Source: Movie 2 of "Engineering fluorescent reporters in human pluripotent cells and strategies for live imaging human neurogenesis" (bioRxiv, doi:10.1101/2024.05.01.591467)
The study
The authors use the piggyBac transposon system to put fluorescent reporters into human pluripotent stem cells, or into neural tissue grown from them, and film cell behaviour in neural rosettes, where the apical surface faces the rosette centre and the basal side is at the periphery.

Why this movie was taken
It follows individual cells in a spinal cord rosette made from H9 human embryonic stem cells. Plasmids were lipofected at day 8-9 of differentiation, so only some cells are labelled. Red is pm-mKate2 (plasma membrane, cell shape); green is H2B-mEos3.2 (chromatin, nuclei). There is no drug or mutation. Single panel; widefield (DeltaVision, 40x) imaging, with deconvolved maximum projections of 30-40 planes 1.5 µm apart. Frames are 10 min apart, with a printed clock from 0 to 1220 min. No scale bar is visible in the frames supplied. Rosettes were filmed at day 13-14 or day 18-19; which applies here is not stated. The next movie uses the same labels, so the match rests on the file's caption.

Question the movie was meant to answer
How do labelled cells and their nuclei behave over time, and how is any division oriented relative to the apical surface?

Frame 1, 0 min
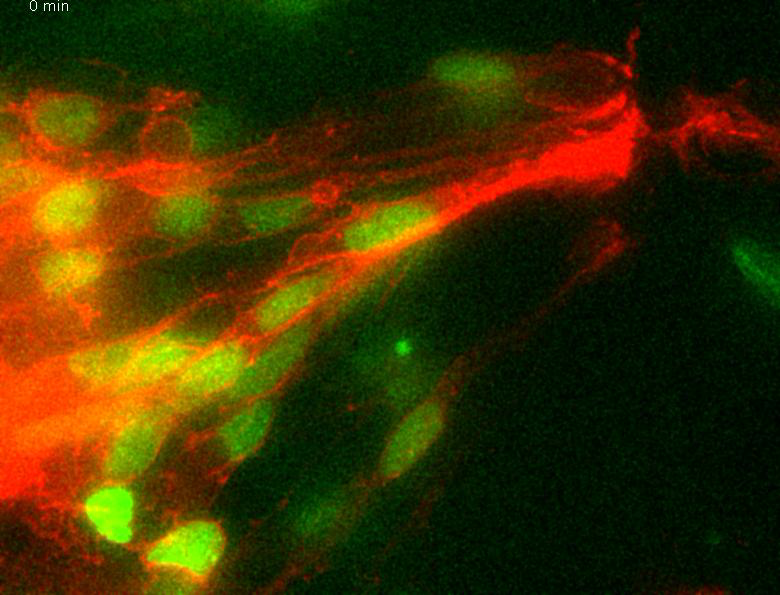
This is a human neuroepithelium in culture: spinal cord progenitors arranged radially, each stretched between an apical endfoot at the rosette centre and a basal process at the periphery. In such pseudostratified epithelia, junctions normally hold the endfeet together while nuclei move with the cell cycle, away from the apical surface in G1, back in G2, and divide there. Newborn neurons withdraw their apical attachment and settle basally. Because lipofection labelled only some cells, pm-mKate2 can trace single processes and H2B-mEos3.2 can report nuclear position, chromatin condensation and division angle; the dark gaps are probably filled by unlabelled neighbours.

At the start, labelled progenitors converge on a blunt, membrane-rich face that is probably the apical surface, with processes from the opposite side of the rosette meeting it. The brightest endfoot is broad, perhaps several overlapping in projection. Most nuclei are smooth ovals aligned with their processes and staggered at different depths, as expected of interphase cells in an unsynchronised population. One relatively isolated cell shows the bipolar form well: an elongated nucleus sits far basally, linked by a thin process to a small, flared apical tip. No clear metaphase or anaphase is visible. Two very bright peripheral nuclei could be high expressors or dying cells.

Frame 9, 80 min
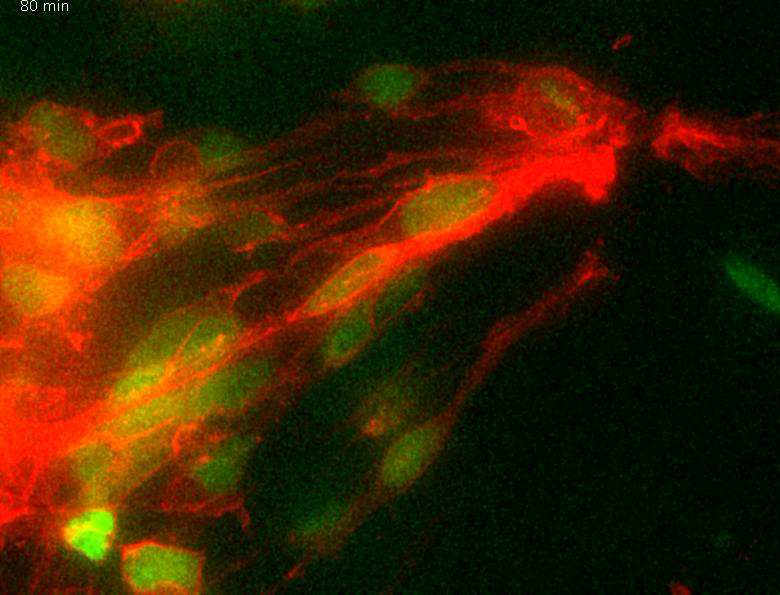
Progenitor nuclei are moving both ways along the apicobasal axis, the unsynchronised traffic expected of interkinetic nuclear migration. Two nuclei in the main bundle advance steadily toward the endfeet, and the leading one becomes broader, consistent with G2 cells approaching division. Along the edge of the fan, another nucleus moves basally and rounds up, perhaps in G1 or displaced by crowding. The isolated cell's nucleus hardly moves although its apical process thickens, so tissue drift cannot explain these opposing movements.

At the apical surface, a cell in the fan has a swollen, rounded outline and is entering mitosis. Its H2B is diffuse at 60 min, clumped at 70 min and gathered into a compact bar by 80 min, about three times longer than wide, which is most likely a metaphase plate. The bar lies obliquely, roughly 45° to the processes beside it, so a planar division is not assured, and the plate could still turn before anaphase.

At the periphery, the brightest nucleus compacts and then becomes lobed, which favours dying over simple high expression for that cell.

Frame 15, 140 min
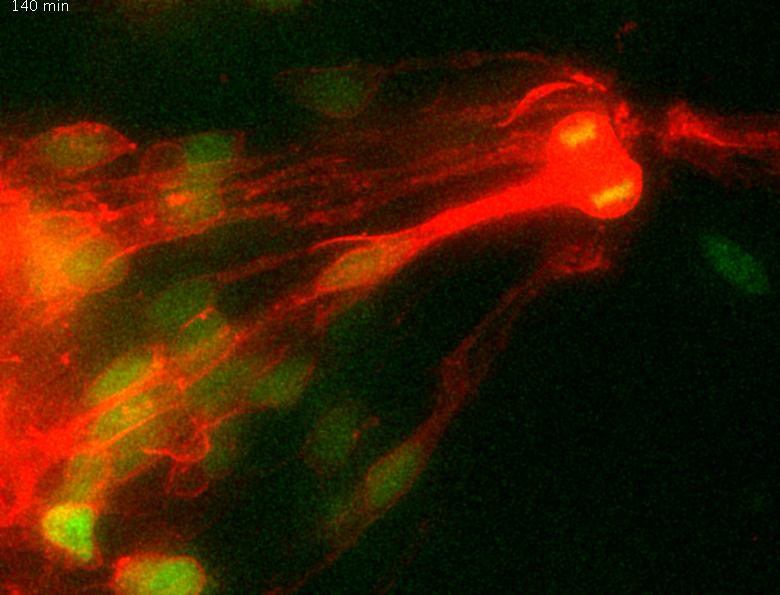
A progenitor has completed its apical nuclear migration and divided at the rosette centre. The leading nucleus moves slowly until 100 min, then quickly reaches the endfoot by 110 min, its H2B already mottled as chromatin condenses. By 120 min the cell has absorbed its broad endfoot into a sphere, so that endfoot was largely this one cell's; a metaphase plate forms by 130 min and two parallel chromatin sets separate by 140 min, in anaphase.

The plate lies along the apicobasal axis and the sets part across it, at nearly 90° to the basal process, so the spindle is parallel to the apical surface: a planar division, as far as a projection can show. The basal process persists throughout, and the bilobed outline suggests early furrowing. Daughter fates cannot yet be inferred.

The following nucleus stays nearly in place, while the edge nucleus continues basally. The neighbour with the plate-like bar probably leaves metaphase: at 90 min its H2B forms two faint patches close together, and it then fades out by 120 min. The patches never part clearly, so that division may run through the depth of the tissue, and its outcome is not resolved.

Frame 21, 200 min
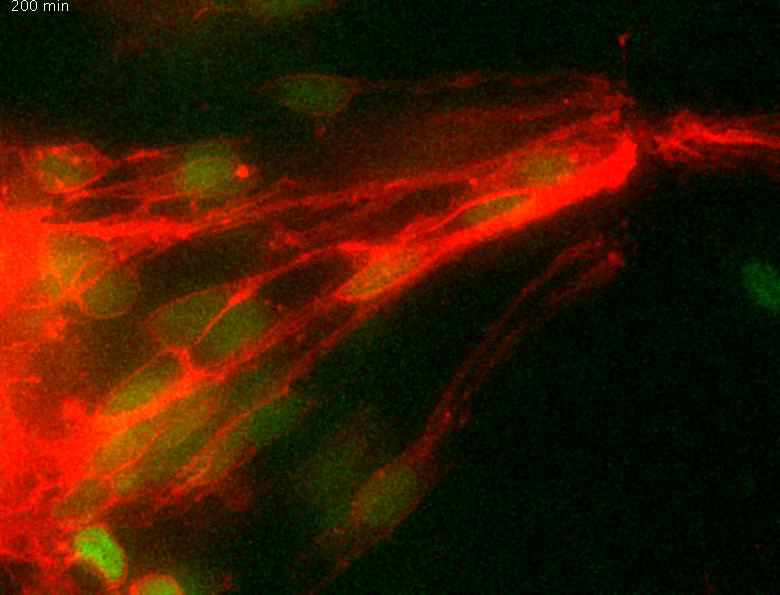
The division is complete, and both daughters are rejoining the epithelium as elongated cells. H2B loosens from compact anaphase sets at 150 min to diffuse ovals by 160-170 min, so nuclei have re-formed while the rounded cell flattens and a broad apical endfoot re-spreads. That speed fits mitotic exit: cortical tension relaxes as the chromatin decondenses.

The daughters then diverge despite the planar-looking division. Both nuclei first shift off the apical face; one then stalls, while its sister slims and overtakes it basally by 190-200 min. The leading nucleus lies along the thick parental basal process, which its cell probably inherited. The other daughter is fainter in pm-mKate2 and initially has only a short basal tip, perhaps regrowing a process. Overlap makes this assignment uncertain, and neither pattern establishes fate; both still appear to reach the apical surface.

The following nucleus remains nearly stationary. The lobed peripheral nucleus has returned to a smooth oval, weakening my earlier reading of cell death.

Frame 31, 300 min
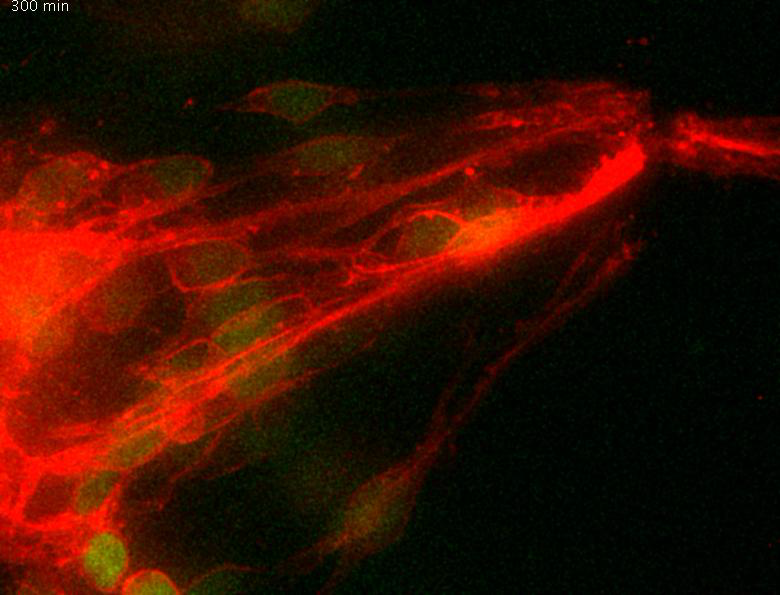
Both daughters have now left the apical surface, completing the basal half of interkinetic nuclear migration after division. The slimmer daughter's nucleus moves basally while the following nucleus starts advancing apically, and the two come together by about 230 min. The second daughter's nucleus stays near the endfoot until then and retreats between 250 and 300 min, leaving the subapical zone empty of labelled nuclei. The broad endfoot persists, so at least one of these cells remains attached apically. Crowding makes individual identities uncertain after 230 min. Nuclei squeezing past each other in narrow processes could explain their changing shapes, and staggered departure by sisters does not by itself indicate different fates.

Elsewhere in the fan, another nucleus emerges from the peripheral group and moves rapidly apically between 250 and 280 min, then pauses. This resembles a G2 approach, but its H2B remains diffuse and no new mitosis is visible. The bright peripheral nucleus stays smooth and oval, further weakening the cell-death reading.

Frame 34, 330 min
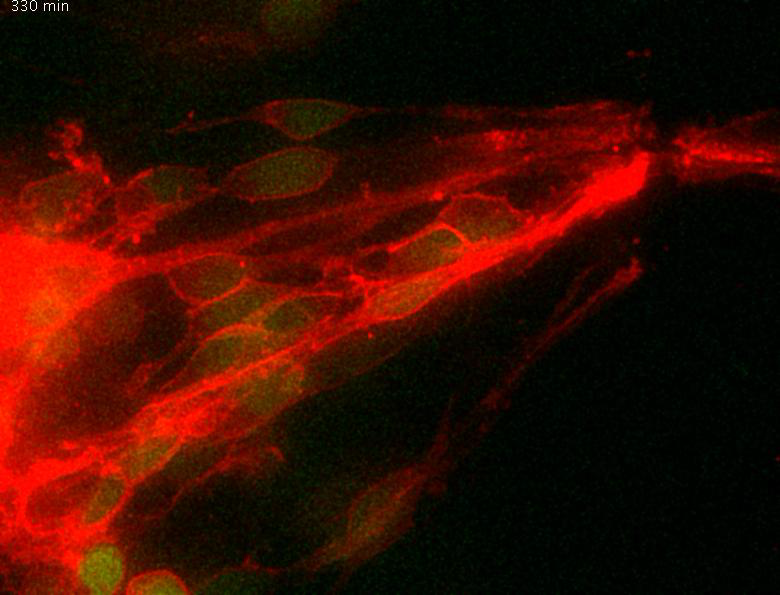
One nucleus continues basally through the crowd while its two neighbours hold back, so nuclear migration here is cell-specific. The cell with the brightest pm-mKate2 carries its nucleus steadily down the thick process by about one nuclear length, passing beneath a neighbour and becoming longer and slimmer as its process narrows. That resolves the crowd into three nuclei, probably the two daughters and the following nucleus, although I cannot say which is which. The mover may be the later-leaving daughter: it is still continuous with a persistent, broad apical endfoot, so basal movement does not mean it has detached.

In other neuroepithelia, basal migration reflects actomyosin or kinesin activity and passive displacement by crowding; this movie cannot separate them.

In the outer fan, another nucleus also drifts basally, while one in the basal group edges apically. H2B stays diffuse in all of them, so no new mitosis is evident. A ragged membrane protrusion extends at the periphery, perhaps a basal process exploring its surroundings or local blebbing.

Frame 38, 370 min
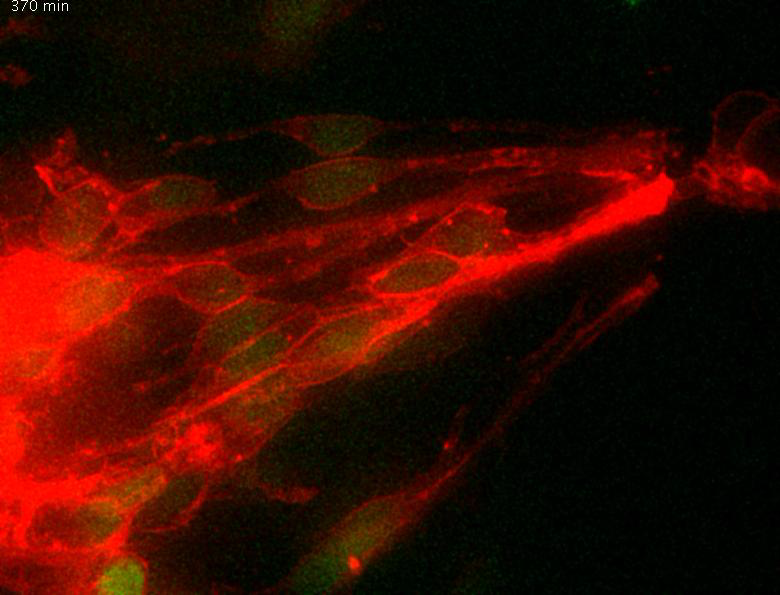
The basally moving nucleus in the main bundle now pulls clear of its two neighbours, so the trio has separated along the apicobasal axis. It travels another nuclear length or more down the thick process, mostly by 360 min, then broadens as it reaches the basal group, consistent with leaving a tight passage. The broad endfoot stays in place. The other two nuclei barely move until 360 min, then fall back slightly relative to the endfoot. The more apical cell sends short spikes from its apical side, but overlap hides whether it still has its own apical attachment.

Traffic remains two-way: a nucleus advances apically from the periphery to lie beside the isolated cell's nucleus. All these nuclei keep diffuse H2B.

Across the lumen, a rounded cell outline bulges near the apical face by 370 min. This could be mitotic rounding or blebbing; no chromatin is visible inside. The peripheral protrusion balloons at 340 min, then shrinks and elongates, favouring blebbing over simple process exploration.

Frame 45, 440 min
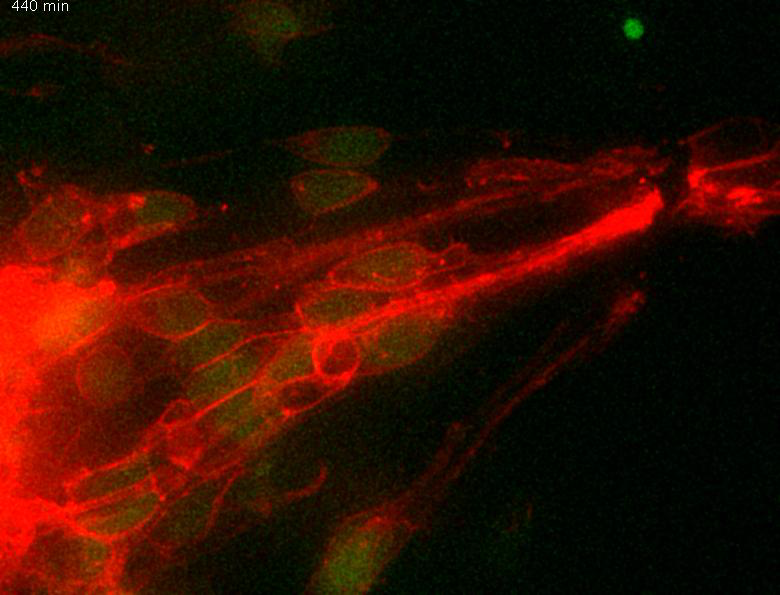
A progenitor across the lumen probably rounds and divides at the apical surface, seen through pm-mKate2 alone. Its bulge becomes a full sphere by 400 min; at 410 min two rounded outlines abut across a bright membrane seam, and by 430-440 min both have stretched into slender profiles side by side. The seam runs along the cells' long axis, so the division looks planar. No H2B is visible, perhaps because this cell did not take up that plasmid, and other endfeet overlap the lower profile, so chromatin does not confirm it.

The two nuclei that had held back in the main bundle are now moving basally, while another advances apically past them, so progenitors keep exchanging depth positions. The more apical cell retreats by about one nuclear length, mostly after 400 min, trailing a short, branched apical protrusion. That suggests either rear membrane being drawn in or an exploratory tip; its remodelling raises the possibility of detachment, as in newborn neurons, but the neighbouring bright process could hide a thin apical link. Along the other side of the bundle, the advancing nucleus becomes clear from 420 min. Its diffuse H2B fits interphase. Nucleus-free membrane rings within the bundle are probably blebs or process swellings.

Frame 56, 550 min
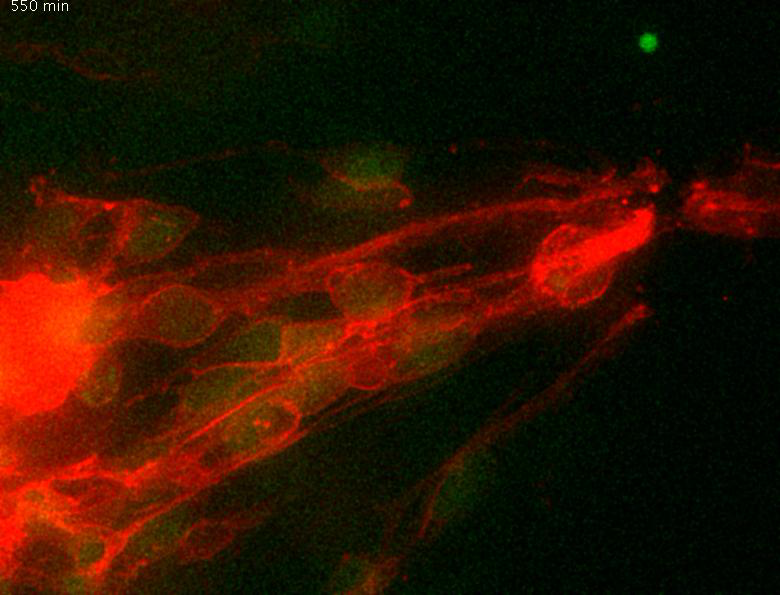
An unlabelled progenitor probably rounds and divides at the apical surface, visible only because the labelled cells yield around it. By 480 min a smooth, dark sphere presses into the main bundle just beneath the endfeet and bends the bright process. By 500 min there are two rounded voids, separated by labelled membrane; they lengthen by 510 min and narrow by 530 min. This sequence fits two daughters separating and re-elongating, with neighbours' processes squeezed between them, although no chromatin confirms it. The bright endfoot keeps its place throughout, as junctional anchoring would predict.

By 550 min, a second sphere, outlined by pm-mKate2, surrounds or overlies that endfoot. A small, compact H2B spot sits at its basal side from 540 min, with only faint H2B beside it. That is not a metaphase plate; it could be a dying fragment against a swollen process, or a faint cell rounding up.

The nucleus with the branched apical protrusion edges apically until 510 min, its process then appearing to reach the endfoot, before it falls back and broadens. That weakens my suggestion of detachment. Beside the isolated process, two previously crowded nuclei now lie at different depths.

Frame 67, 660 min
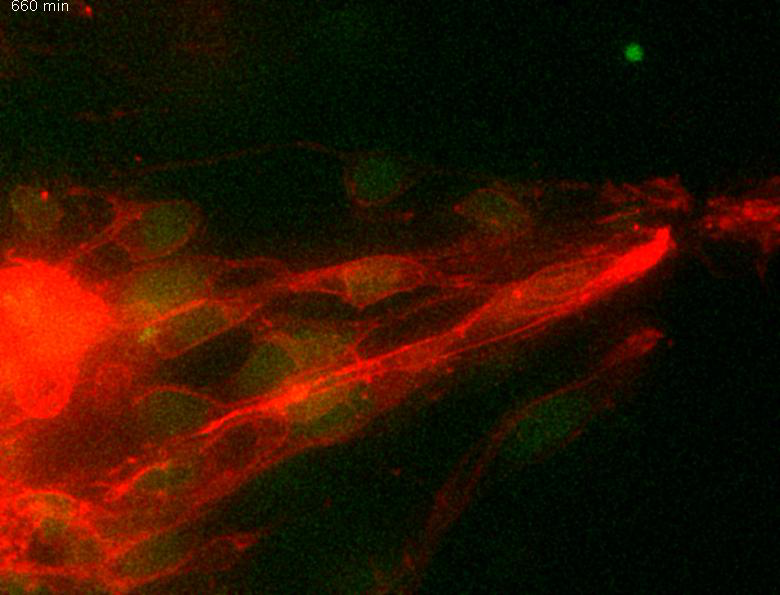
A progenitor in the main bundle makes a fast apical run and divides beside the endfoot. One nucleus in the bundle hops apically between 570 and 590 min, passing a compact H2B spot, and is still elongated with diffuse H2B at 600 min. By 610-620 min the cell is a large sphere on a thick basal process and its H2B is mottled. At 640 min two separate chromatin sets are visible, in anaphase, as the outline splits into two rounded cells; by 650-660 min both have become slender.

The sets part almost along the basal process, within about 10° in projection, so one daughter lies next to the endfoot and the other directly basal to it. Unlike the first division, this one is far from planar, unless tilt in depth misleads; fate remains unknown. The earlier sphere at 550 min shrinks and flattens by 590 min without visible daughters, so its mitosis is unsupported.

The long-stationary nucleus on the isolated process now moves clearly apically, mostly after 620 min, perhaps entering G2. Along the fan's edge, two overlapping nuclei separate as one advances apically.

At the periphery, a nucleus develops a bright H2B rim by 570 min and dwindles to a speck by 660 min, suggesting chromatin collapse and cell death.

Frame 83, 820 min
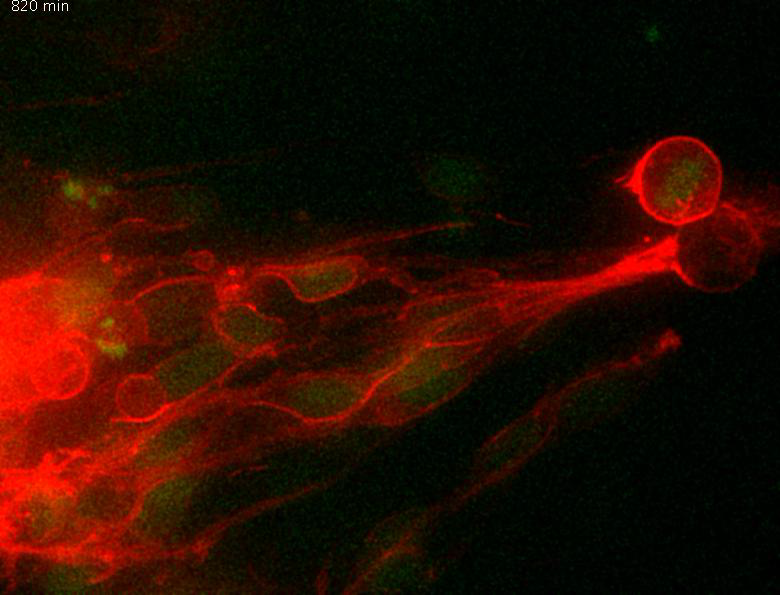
Two progenitors now enter mitosis at the apical surface, and one completes it, showing that interkinetic migration ends in apical rounding. The isolated cell's nucleus, already advancing, reaches the tip, and by 680 min the cell is a sphere on a retained, threadlike basal process, its H2B clumped by 690 min. At 700 min two chromatin sets have parted, in anaphase, and by 710 min a membrane partition separates two daughters. The sets separate at about 70° to the basal process and the partition lies roughly along it, so the division is close to planar; the partition meets the basal process. By 740 min the daughters have re-elongated; one nucleus then leads basally, the same staggering as in the first division. Process inheritance and fate remain unresolved.

The fan-edge cell broadens apically by 770 min and is spherical with clumped H2B by 790 min. At 820 min its chromatin is elongated and still broad, perhaps congressing, with no anaphase yet. A sphere across the lumen lacks visible chromatin, so its mitosis is uncertain.

At the periphery, H2B forms a crescent, then bright clumps, and similar clumps appear nearby, strengthening the case for apoptosis.

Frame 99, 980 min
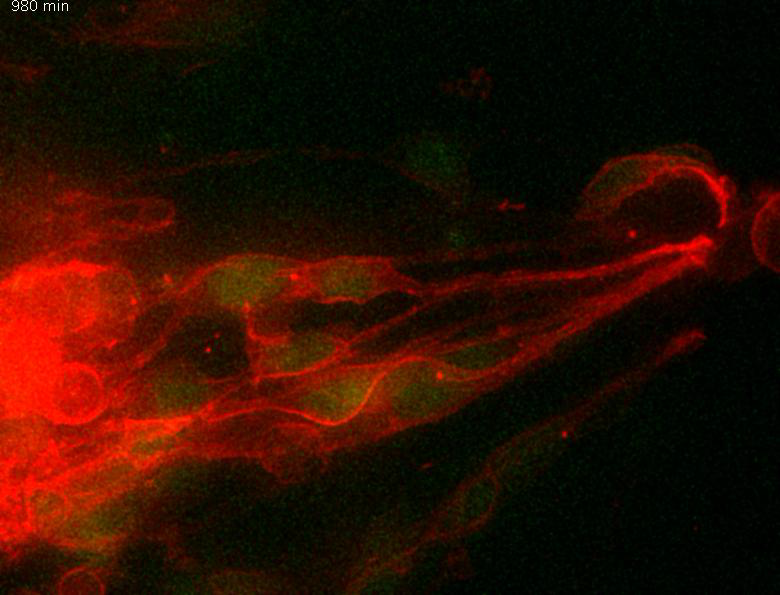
The fan-edge progenitor completes mitosis with its spindle lying closer to the apicobasal axis than to the apical surface. A metaphase plate at 830 min stands almost across the line of the process, and by 840 min two chromatin sets have parted at about 30° to that line. The abutting daughters therefore lie one apical, one basal, the basal one carrying the spike at the old process site. Plate and anaphase agree, so rotation after anaphase is not the cause, though tilt in the projection could contribute. H2B is diffuse again by 860-870 min as both cells flatten, and one extends a tapered basal tip no longer evident by 950 min. They then arch over a smooth dark space, probably an unlabelled rounded neighbour; fate remains unresolved. The sphere across the lumen is split by a bright membrane arc at 840 min, so it may divide too, but shows no H2B.

The isolated cell's leading daughter nucleus continues basally, mostly by 870 min, while the endfoot stays put and its sister lags. In the bundle, one nucleus emerges from the basal group and travels apically after 900 min, and another advances more modestly, both with diffuse H2B. The peripheral chromatin clumps disappear by 980 min, consistent with clearance of dying cells, though debris could have drifted out of focus.

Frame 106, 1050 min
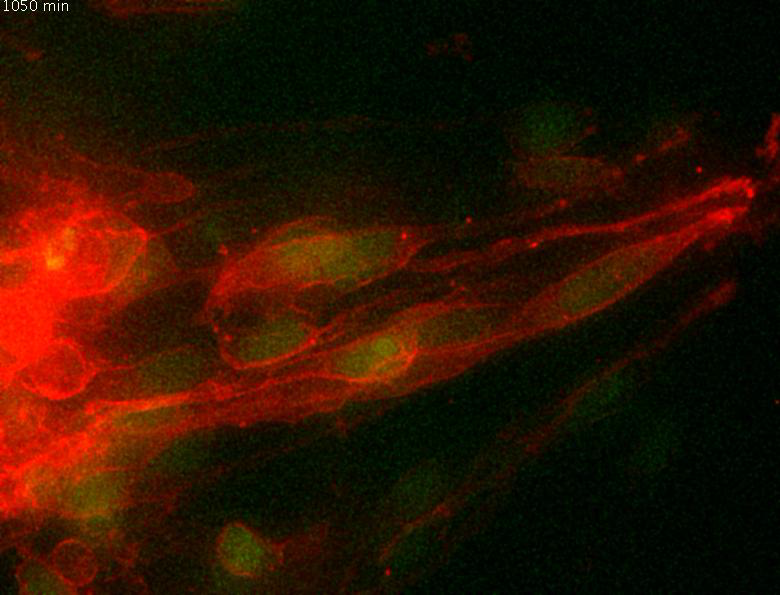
A progenitor in the main bundle now sends its nucleus quickly toward the apical surface, probably in late G2. One nucleus leaves an overlapping pair slowly until 1030 min, then makes most of its advance by 1040 min. By 1050 min it lies just beneath the endfeet, long and slim with diffuse H2B, so it is not yet in mitosis. Its neighbour stays behind and the endfeet shift much less, which rules out tissue drift as the cause. Dynein or actomyosin drives such runs in other neuroepithelia.

Near the fan-edge division, the dark space collapses by 1020 min, so the unlabelled neighbour has probably re-elongated or moved away; no paired outlines show a division. A labelled daughter there becomes compact, then slender, and shifts basally, possibly still linked apically by a thin, beaded process. A faint nucleus advances apically to lie beside it.

At the periphery, fragmented H2B reappears at 990 min and then fades. My earlier inference of clearance was premature: either another cell died or debris returned to focus.

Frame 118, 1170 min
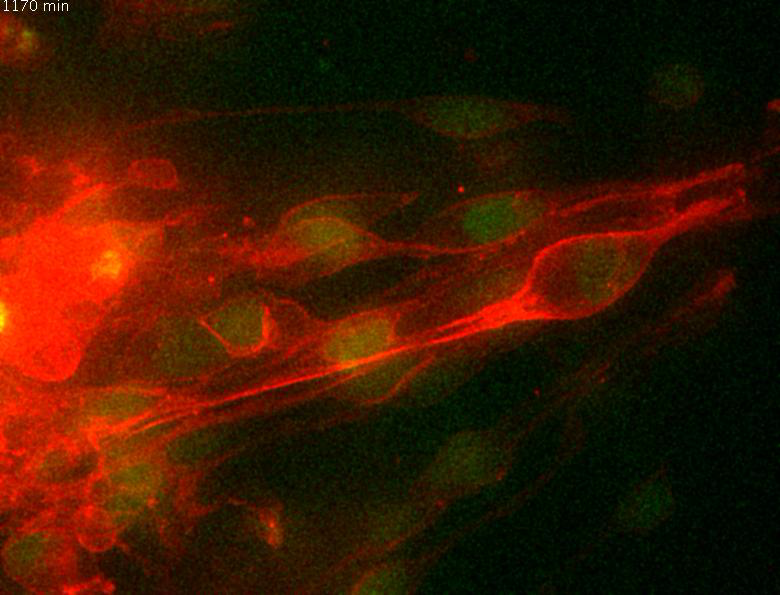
The progenitor that ran toward the endfeet now appears to begin mitotic rounding, after its nucleus edges further apically by 1070 min and then slips back basally until about 1130 min. Between 1150 and 1170 min its pm-mKate2 outline swells abruptly into an oval, still joined to a short apical stalk and a bright basal process. H2B looks faint and uneven, without a plate, so prophase is possible but swelling of an overlapping cell is not excluded. The backward slip shows that an apical run need not end directly in division.

At the fan's edge, two overlapping nuclei separate as one advances apically until about 1150 min, probably in G2, while its neighbour lags. An outlying bipolar cell instead moves its nucleus basally along a long, thin process. The labelled fan-edge daughter beside it contracts to a thin sliver by 1120 min and fades by about 1150 min, either leaving the imaged depth or dying. Near the basal group, two cells come to abut across a membrane seam.

At the periphery, one cell shrinks, forms an H2B crescent by 1130 min and then loses most of its signal, and within the bright basal group another keeps paired H2B clumps through most of the interval; both are consistent with apoptosis.

